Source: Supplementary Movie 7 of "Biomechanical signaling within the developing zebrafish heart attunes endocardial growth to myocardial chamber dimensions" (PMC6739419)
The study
The authors study how growth of the endocardium (the heart's inner endothelial lining) relates to that of the myocardium (its muscle layer) in zebrafish embryos. One method is cutting a cell junction with a UV laser and filming what follows, to estimate tension on the junction.

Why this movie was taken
It shows a cut in an embryo injected with a morpholino against Cadherin-5 (label "cdh5 MO"), an endothelial adherens junction protein, for comparison with wild type. The embryo is at 40 hpf, with its heartbeat paused by tricaine. Tg(act2:myl12.1-EGFP) marks non-muscle myosin II; signal appears dark on a light background. It outlines endocardial cells beneath their membranes and also marks myocardium. Single optical plane; labels name the myocardium (red) and endocardium (green); yellow arrows are added by the authors. The methods give cuts 4 µm long, in atrial endocardium near the inflow tract, and images every 0.2 s; no clock or scale bar is visible, and the file's frames may not match that interval.

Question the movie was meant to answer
What does the myosin signal at an endocardial junction do after a laser cut when Cadherin-5 is knocked down, and how far and how fast does anything move?

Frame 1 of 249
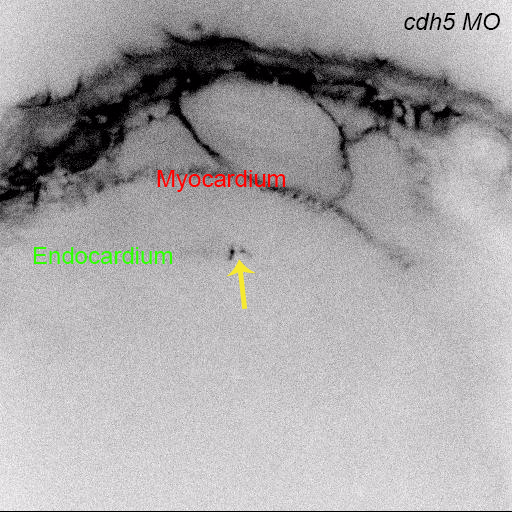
The atrial wall of this 40 hpf heart is two epithelial-like sheets: an outer myocardium that contracts, and an inner endocardium that lines the lumen, normally separated by extracellular matrix, the cardiac jelly. Non-muscle myosin II pulls on actin beneath the cell membranes, and adherens junctions pass that pull between neighbours. In endothelium generally, Cadherin-5 (VE-cadherin) is the main adhesion molecule linking this cortex across cells, so its knockdown should weaken force transmission through the endocardium. The cut tests this: if a junction is under tension, its freed ends should spring apart, quickly at first and then slowing as drag and elasticity take over. Tricaine removes the heartbeat, which would otherwise mask such movement.

Myosin is strong along the outer tissue and traces large myocardial cells with continuous cortical outlines, including a long inner border. The endocardium shows far less: a compact spot and a fainter short arc beside it at the arrow, with only a trace toward the endocardium label. That sparse signal could reflect a poorly assembled junctional cortex after knockdown, but a thin sheet grazed by one optical plane would look similar. The small gap between spot and arc cannot be read as recoil, since one frame does not show whether the cut has occurred.

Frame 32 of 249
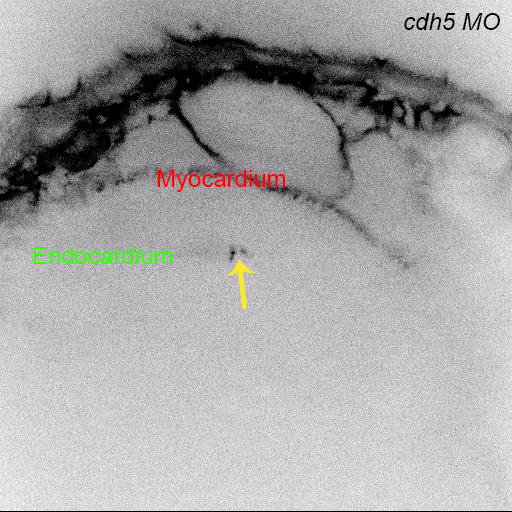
The endocardial junction stays mechanically quiet over this interval. The compact myosin spot and the fainter arc beside it keep their positions and the small gap between them, and the arc's slight variation in strength is within the noise of so weak a signal. The myocardial cell borders also hold their shape and place, so tricaine has stopped the beat well enough that a later displacement of the endocardium alone could be read as local.

A stable position means that the pull of cortical myosin is balanced by resistance from neighbouring cells, matrix and the cortex itself. It does not show that tension is low, because a taut junction also sits still until it is cut. No ablation mark or abrupt loss of myosin shows, so this is probably the baseline before the cut, though a cut made earlier, with little or no recoil, cannot be excluded.

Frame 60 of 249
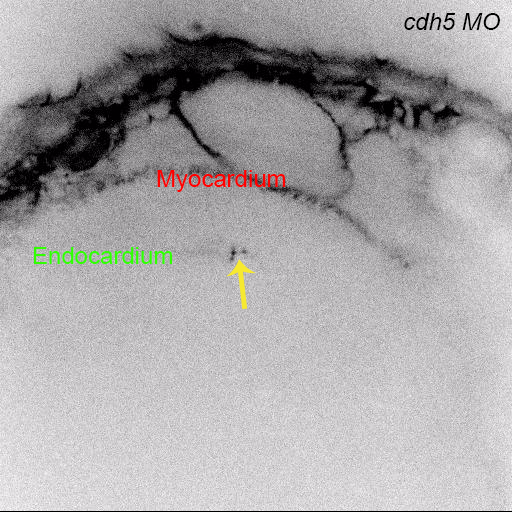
The endocardial junction still shows no measurable recoil. The compact myosin spot and the short arc beside it stay side by side, with no progressive widening between them. The small change in how the arc meets the spot is probably focus or noise in such a weak signal, not junction closure or new myosin recruitment. The faint trace leading toward the endocardium label also stays close to background.

The myocardial borders keep their shape too, so tissue drift is not hiding an opposite movement of the endocardium. Cortical forces at the junction therefore remain balanced, with no sign of the fast early separation that release of a taut junction would produce. Because no clear cut is visible, this still fits an uncut baseline and cannot yet be taken as evidence that Cadherin-5 knockdown lowers tension.

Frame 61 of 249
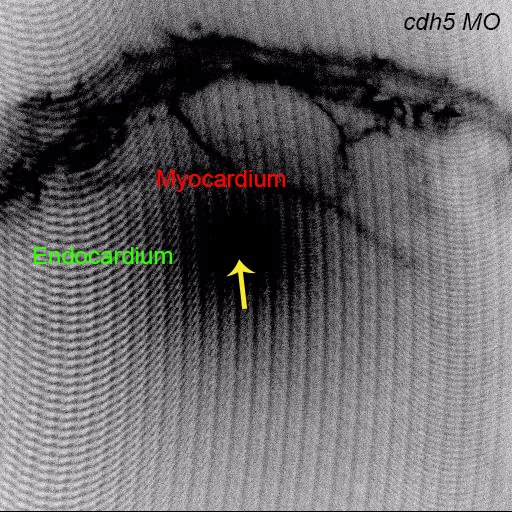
The endocardial junction is now being cut. The UV laser should be severing the cortical actomyosin, and probably the adjoining membrane and remaining adhesions, over a few micrometres at the arrow. The abrupt dark patch and stripes are laser light flooding the detector, not a surge of myosin, and the patch's spread does not show the extent of damage.

The glare hides the compact myosin spot and the arc, so this frame cannot show whether the cortex has parted or begun to recoil. Any elastic release would start now, fastest at first, so some of it may be missed. The myocardial borders that remain visible hold their positions, giving no sign that the pulse jolts the whole wall.

This makes the earlier frames the uncut baseline: the small gap between spot and arc existed before the cut, and their stillness says nothing about tension. Recoil must be measured as widening beyond that gap once the glare clears.

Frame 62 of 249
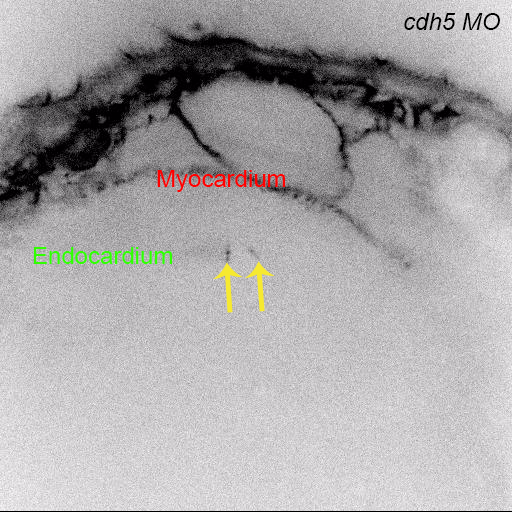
The endocardial junction has sprung apart at the cut. As the glare clears, two weaker myosin remnants face each other across an empty stretch: a short, upright streak on the side of the endocardium label and a fainter, slanting arc opposite, each marked by an author's arrow. Their centres lie about 2.4 times as far apart as the spot and arc did before the cut. The inner myocardial border has not moved, so the response is confined to the endocardium.

Laser destruction or bleaching along the roughly 4 µm cut (by the methods) would empty the middle but would not carry the flanks outward. Here both remnants lie outside the former positions of the spot and arc, on ground where myosin was weak before, and the farther one has shifted more. If they are the same structures, as their shapes suggest, a large part of the opening is true recoil, completed within two frame steps (0.4 s if frames are 0.2 s apart). The junction was therefore probably under tension despite Cadherin-5 knockdown. The glare hides the path of this movement, so its peak speed cannot be read.

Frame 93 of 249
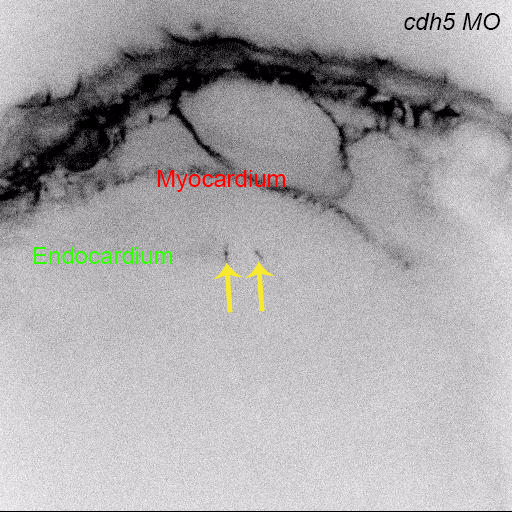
The cut endocardial junction keeps recoiling, at a falling rate. The two myosin remnants separate by about a further 30% of the gap seen as the glare cleared. Roughly half of that comes in the first handful of frames, and the gap is still creeping wider at the end of the interval. The remnant farther from the endocardium label makes most of the movement, while the myocardial borders stay put, so the recoil is local and not tissue drift.

A fast start followed by slower creep fits a viscoelastic material: released tension first moves the ends quickly, then drag from cytoplasm, matrix and remaining attachments slows them. The unequal movement suggests that the two ends are held differently, perhaps by a stiffer neighbour on the label side. Whether Cadherin-5 knockdown changes the recoil needs a wild-type cut. The farther remnant also becomes more compact and its myosin signal rises by about a quarter, perhaps because its cortex shortens, though a change of focus could mimic this. Myosin has not refilled the gap, so there is no sign of junction repair yet.

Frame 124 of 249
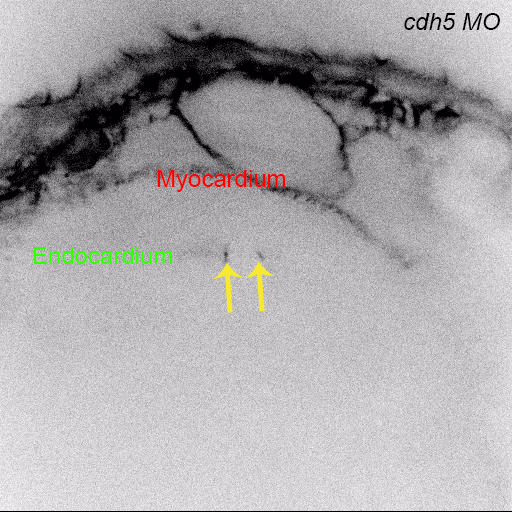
The cut endocardial junction is still opening, more slowly than before. The gap between the myosin remnants widens by a further 8% or so, almost entirely because the remnant farther from the endocardium label moves outward and slightly away from the myocardium. The one nearer the label holds its place. The myocardial borders stay still, so tissue drift does not explain this. The junction has therefore not reached balance: the freed cortex, neighbouring cells and matrix are probably yielding by slow viscous creep after the faster elastic release.

Myosin does not refill the gap. The farther remnant grows a little stronger and more compact, which could be cortex gathering as it shortens, or a slight focus change; bleaching would have weakened it. In wounded Drosophila embryo cells the actin ring takes about 30 s to assemble and about 10 min to close the wound (PMC9497110). If the frames are 0.2 s apart, this interval ends about 12 s after the cut, so the lack of refilling does not show that Cadherin-5 knockdown blocks repair.

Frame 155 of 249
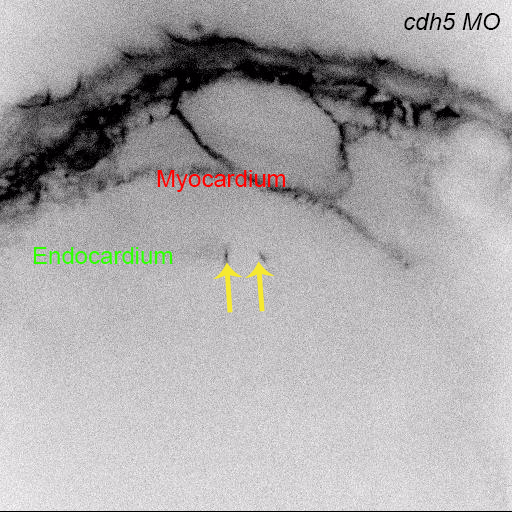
The cut endocardial junction goes on creeping open at a decreasing rate, with no closure. The gap widens by about another 5%. The myosin remnant farther from the endocardium label keeps moving outward and away from the myocardium, while the nearer one keeps its place along the junction and only sinks slightly in the same direction. The main myocardial borders near the cut move far less than the farther remnant, so tissue drift explains little of the widening.

Slow movement this long after the cut, about 19 s if frames are 0.2 s apart, fits viscous flow of the cortex, matrix or neighbouring cells as the released tension runs down. Its direction and persistence make noise unlikely. It does not show how Cadherin-5 loss affects the recoil without the wild-type cut.

Myosin has not bridged the gap. The farther remnant is by now clearly stronger and more compact than just after the cut, so some cortex may have gathered there by shortening or recruitment. A shift of focus could also contribute, and nothing here separates these.

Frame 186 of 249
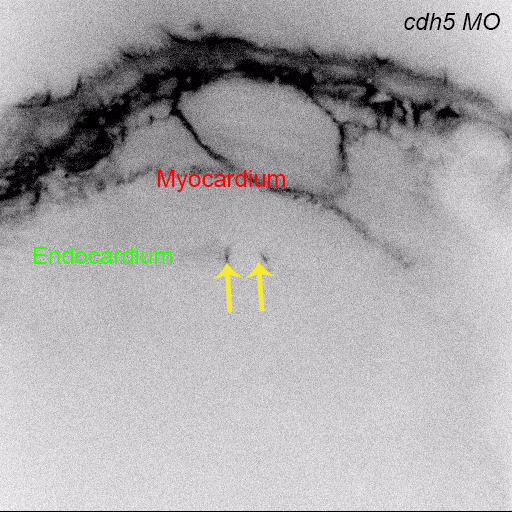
The recoil of the cut endocardial junction is nearly spent. The gap between the myosin remnants widens by only about 3%, less than in the interval before. The farther remnant still moves outward, but the nearer one now follows slightly in the same direction, and both sink a little away from the myocardium. The neighbouring myocardium also begins to change: the large cell's side membrane and inner corner shift a little and its side contact fades. Part of the endocardial movement may therefore be a slow shift of the tissue or focal plane, which the earlier creep was largely free of.

The released pull is coming into balance with the remaining cortex, neighbouring cells and matrix. The late approach to rest says more about how those surroundings yield than about how taut the junction was.

Myosin has not bridged the gap about 25 s after the cut if frames are 0.2 s apart. The farther remnant has become stronger and more compact, and the hazy signal just outside the nearer one has started to strengthen. Either could be slow myosin gathering at the ends, or tissue moving into the plane.

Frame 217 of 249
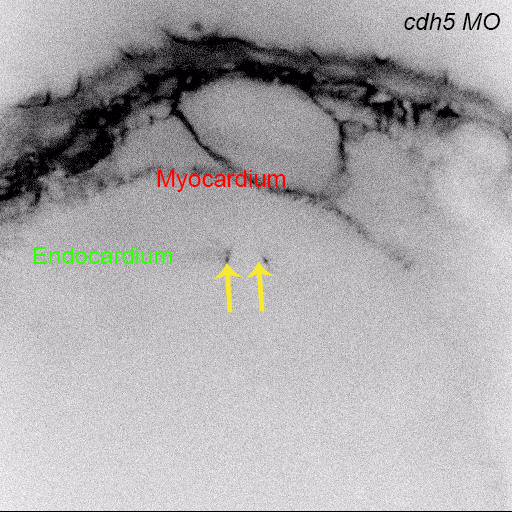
The cut endocardial junction comes to rest. The gap between the myosin remnants widens by only about 2%, nearly all early in the interval, and is then steady. The farther remnant makes a last small outward shift, completing the slow creep of the earlier intervals. Both remnants also sink slightly farther from the myocardium, while the large myocardial cell's side membrane and inner corner continue to shift a little, so a slow movement of the tissue or focal plane probably accounts for this shared part.

At rest, the pull left in the cut cortex is balanced by remaining attachments, neighbouring cells and matrix. The farther remnant has become steadily shorter and more dot-like since the cut. That persistent trend fits a cortex that shortens as its tension is released, though a change of focus could contribute. The hazy myosin signal just outside the nearer remnant keeps strengthening, probably by gathering at that end or by tissue entering the plane. Myosin still does not bridge the gap, about 31 s after the cut if frames are 0.2 s apart, so no junction repair is visible in this plane.

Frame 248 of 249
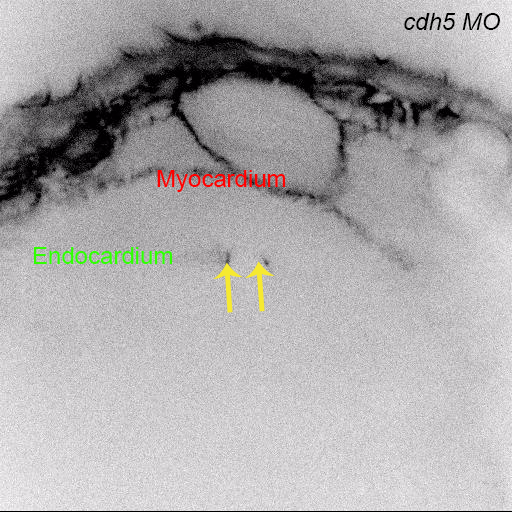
The cut endocardial junction stays at rest. The gap between the myosin remnants no longer changes beyond the uncertainty of such faint signals, so recoil has ended and closure has not begun. The nearby myocardial outline still shifts slightly, most likely through slow movement of the tissue or focal plane.

The hazy myosin signal beside the remnant nearer the endocardium label varies from moment to moment, but averaged over several frames it stands above its level soon after the cut and is still rising slightly. The haze farther out weakens meanwhile. Myosin may be gathering near this end, or the tissue may be tilting through the plane; one optical section cannot tell which.

Overall, the junction sprang apart during the glare, crept open with a falling rate for some 140 frames, and then settled. That is the viscoelastic recoil expected of a junction under tension, so knockdown of Cadherin-5 has not left this one slack. Whether tension is reduced needs matched wild-type cuts. The gap is still unbridged about 37 s after the cut if frames are 0.2 s apart, which leaves later repair untested.

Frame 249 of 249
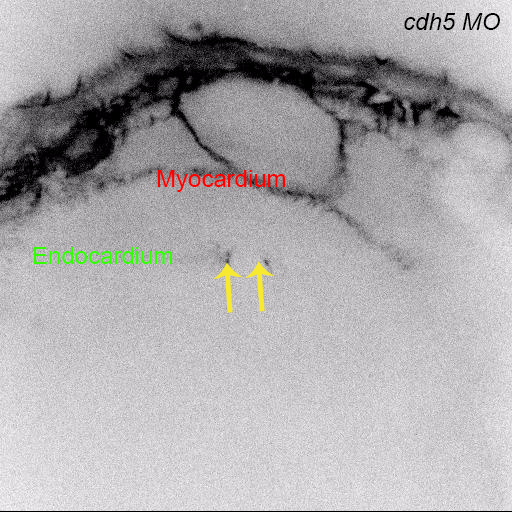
The cut endocardial junction does not change mechanically over this single frame step. Both myosin remnants keep their positions with the gap between them unbridged, and the myocardial borders hold over this step. The hazy myosin signal beside the remnant nearer the endocardium label looks patchier, but its strength stays within the usual variation between frames. A difference this small and quick is noise; it neither supports nor weakens the slow strengthening seen over many frames.

The movie therefore ends with the recoil complete, the remaining pull probably balanced by cortex, neighbouring cells and matrix. The large early opening and the long creep that followed are the measurable relaxation. They show that this junction carried tension, while the wild-type cut is needed to say whether Cadherin-5 knockdown changed how much.

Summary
Endocardial cells carry cortical myosin II that pulls on junctions, and Cadherin-5 helps transmit that pull between neighbours. A cut shows how much pull was stored: freed ends recoil until surrounding cells, matrix and drag balance them. In this knockdown embryo the junction was quiet through frame 60, with a myosin spot and short arc slightly apart. The laser cut it at frame 61 (about 12 s, if frames are 0.2 s apart). By frame 62 two remnants lay outside those positions, 2.4 times as far apart. They kept separating at a falling rate: by frame 93 the gap was about 30% wider than at frame 62, by frame 124 about 41%, by frame 155 about 48%, and it settled near 55% from about frame 205. The remnant farther from the endocardium label moved most. The main myocardial borders were nearly still until about frame 155, so most of this recoil is local. Myosin had not bridged the gap after about 37 s.

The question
The movie answers in relative terms. After the cut, junctional myosin split into two remnants that recoiled outward. About half of the total separation was complete within two frame steps (0.4 s if frames are 0.2 s apart), about four fifths by frame 93 (6 s), and the rest by roughly 29 s. A single exponential fitted after the glare has a time constant of about 12 s; a quick component of under 1 s plus a slow one of about 14 s fits better. Distances in µm and the peak speed remain unknown, because there is no scale bar and the glare hides the first movement. The paper's wild-type cut (Movie 4) also opens quickly and then creeps, to a similar extent if magnification is the same. The authors describe the morphant recoil as apparently not faster than wild type. The movie therefore shows tension that persists after knockdown, and one junction cannot establish that it is weaker.

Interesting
First, the two ends moved unequally: the one near the endocardium label shifted quickly and then stayed, while the other crept for many seconds. The junction may be anchored unevenly, for example by a stiffer neighbour on one side. Confidence is high for the asymmetry and low for its cause. Volumetric imaging of many cuts with a membrane marker would test it.

Second, myosin did not bridge the gap, but the farther remnant became more compact and about half again as strong, and haze beside the nearer one slowly strengthened. In the wild-type movie, myosin builds up far more strongly in the endocardium beyond the cut, starting within about 40 frames. Such recruitment may depend on Cadherin-5, or reflect focus or where each cut fell. Confidence is low. Longer stacks in wild type and morphants with an actin reporter would separate these.

Third, the myocardial outline changed mainly after about frame 155: a side contact of the large cell faded and its inner corner shifted, while both remnants sank slightly away from the myocardium. The tissue may relax slowly under tricaine, or the plane may have drifted. Drift is likelier, and confidence is low. Uncut, tricaine-treated hearts imaged as stacks would tell.

